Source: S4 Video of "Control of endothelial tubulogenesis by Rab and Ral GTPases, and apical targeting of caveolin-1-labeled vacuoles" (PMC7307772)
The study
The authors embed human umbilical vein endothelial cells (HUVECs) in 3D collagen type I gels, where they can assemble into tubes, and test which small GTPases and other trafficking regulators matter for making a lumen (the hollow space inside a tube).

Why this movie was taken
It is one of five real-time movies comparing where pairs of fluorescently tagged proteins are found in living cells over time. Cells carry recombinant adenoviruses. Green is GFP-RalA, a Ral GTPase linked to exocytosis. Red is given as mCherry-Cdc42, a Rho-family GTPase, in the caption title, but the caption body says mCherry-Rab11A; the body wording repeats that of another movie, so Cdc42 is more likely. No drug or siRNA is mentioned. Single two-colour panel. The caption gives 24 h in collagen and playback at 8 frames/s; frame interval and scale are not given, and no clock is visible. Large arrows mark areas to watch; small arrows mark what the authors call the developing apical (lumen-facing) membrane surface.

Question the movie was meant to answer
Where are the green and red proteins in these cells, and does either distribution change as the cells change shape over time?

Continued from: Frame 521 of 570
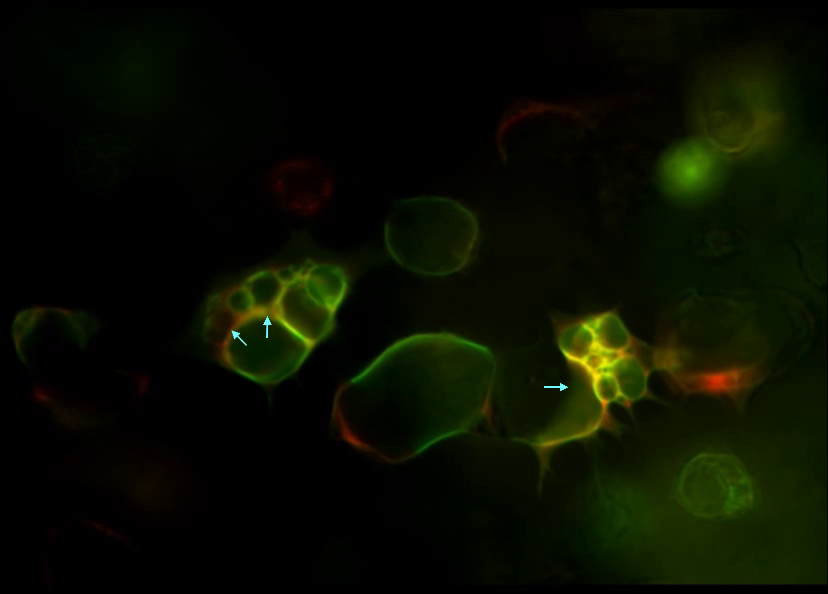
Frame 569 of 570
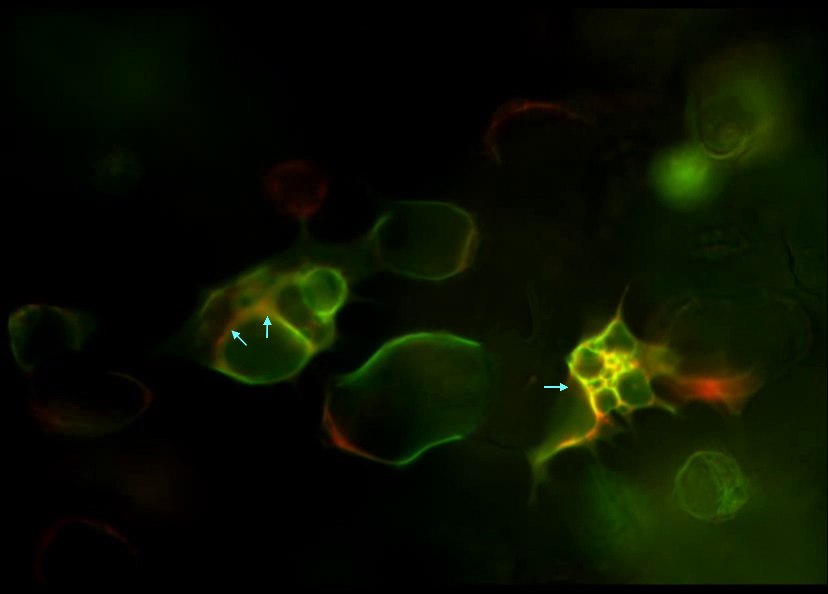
The endothelial spaces probably join further. In the touching pair, the RalA-lined far wall, sharp at first, weakens and then disappears where it faced the space under the arrowed crescent, and the mCherry-bearing wedge of the neighbour at its base goes with it. The pair's upper and lower walls stay clear, and only a thin dark border remains along the bottom between the two spaces. This resembles the earlier loss of the pair's own boundary and suggests one lumen now lined by several cells, though the wall may have tilted or left focus.

The right arrowed HUVEC shifts its anchorage again. The old corner process disappears early, and a spike at the neighbouring corner lengthens steadily into a thin thread, pulling the body to a point. Vacuoles beneath these corners become angular, and more small RalA-lined compartments crowd the hub between them, perhaps through new vesiculation or division. The arrowed crescent straightens and its sheet-like span narrows as the cell pulls, so this apical surface deforms with the cell.

The left arrowed cell's small vacuoles blur into mixed RalA and mCherry signal, by merging or leaving focus, while the main partition persists and the mCherry excess stays on the arrowed wall. Its dim bridges strengthen: one meets the RalA-lined sphere, which flattens, gains mCherry on its far side and loses part of its near wall, and the other meets the mCherry-rich cell above. Multicellular assembly is under way, yet neither arrowed cell has merged its own vacuoles into a single lumen.

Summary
Endothelial cells in collagen make internal space by forming vacuoles, enlarging or fusing them, and joining their spaces with those of neighbours. Frame interval is not given; if 24 h spans the movie evenly, 100 frames is about 4 h. At frame 1 the HUVECs are mostly single and rounded. By frame 217 (about 9 h) vacuoles bounded by GFP-RalA fill the left arrowed cell, and the right one has elongated into a vacuolated column. Between frames 313 and 333 (about 13-14 h) small vacuoles in the right cell's foot join quickly, and the boundary between the touching pair opens. By frame 377 (about 16 h) the right cell has withdrawn from its shaft and lines, with a curved surface marked as developing apical membrane, a space whose other side is bounded by a weakly labelled neighbour. By frame 569 (about 24 h) it is star-shaped, and the pair's far wall next to that space has disappeared. Vacuoles inside the arrowed cells grew and shrank repeatedly; neither cell merged its own into a single lumen, but spaces shared between cells probably formed.

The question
Largely answered for position. Both distributions change with shape. GFP-RalA moves from a polar mass (left arrowed cell) or diffuse signal (right) at frame 1 to vacuole walls, partitions and apical surfaces by frames 217 and 333. The mCherry protein overlaps it but is relatively enriched at the elongated cell's tip (frame 333), in the hub between vacuoles, and at the arrowed apical wall. In the left cell's main compartment, mCherry relative to RalA is near 1 on both sides at frame 377; by frame 569 it is about 1.2 on the arrowed wall and 0.3 on the free wall opposite. This fits earlier reports that Cdc42 gathers subapically beside vacuoles and the forming lumen (PMC4728208, PMC5598984), if mCherry marks Cdc42. Both markers occupy the arrowed membranes, so neither marks them exclusively. Unequal expression, focus shifts and changing channel balance limit other intensity comparisons, the mCherry protein's identity is uncertain, and without perturbation the movie cannot show that either GTPase drives these changes.

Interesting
1. The touching pair's boundary opens within about ten frames (324 to 333) and does not return, leaving one space with mCherry at one end and RalA at the other. The cells probably share a lumen, the asymmetry reflecting which cell expresses which marker. Moderate confidence. Test with confocal stacks, a junction marker and dye injected into the space.

2. Fusion is selective: two vacuoles in the right cell's foot join within a few frames (313 to 315), yet the left cell's main partition persists from frame 333 to 569. That partition may lack fusion machinery, or the vacuoles may be optically superimposed. Persistence is fairly certain, cause is not. Test by fast volumetric imaging with a fluid-phase tracer, with and without RalA or exocyst knockdown.

3. The right cell's marked apical surface caps a space bounded by a neighbour (frame 377), and the wall between that space and the touching pair vanishes by frame 569. A lumen may be assembled by several cells, each lining part of it. Low to moderate confidence, since focus could hide the wall. Test with podocalyxin staining, a label for every cell and electron microscopy.

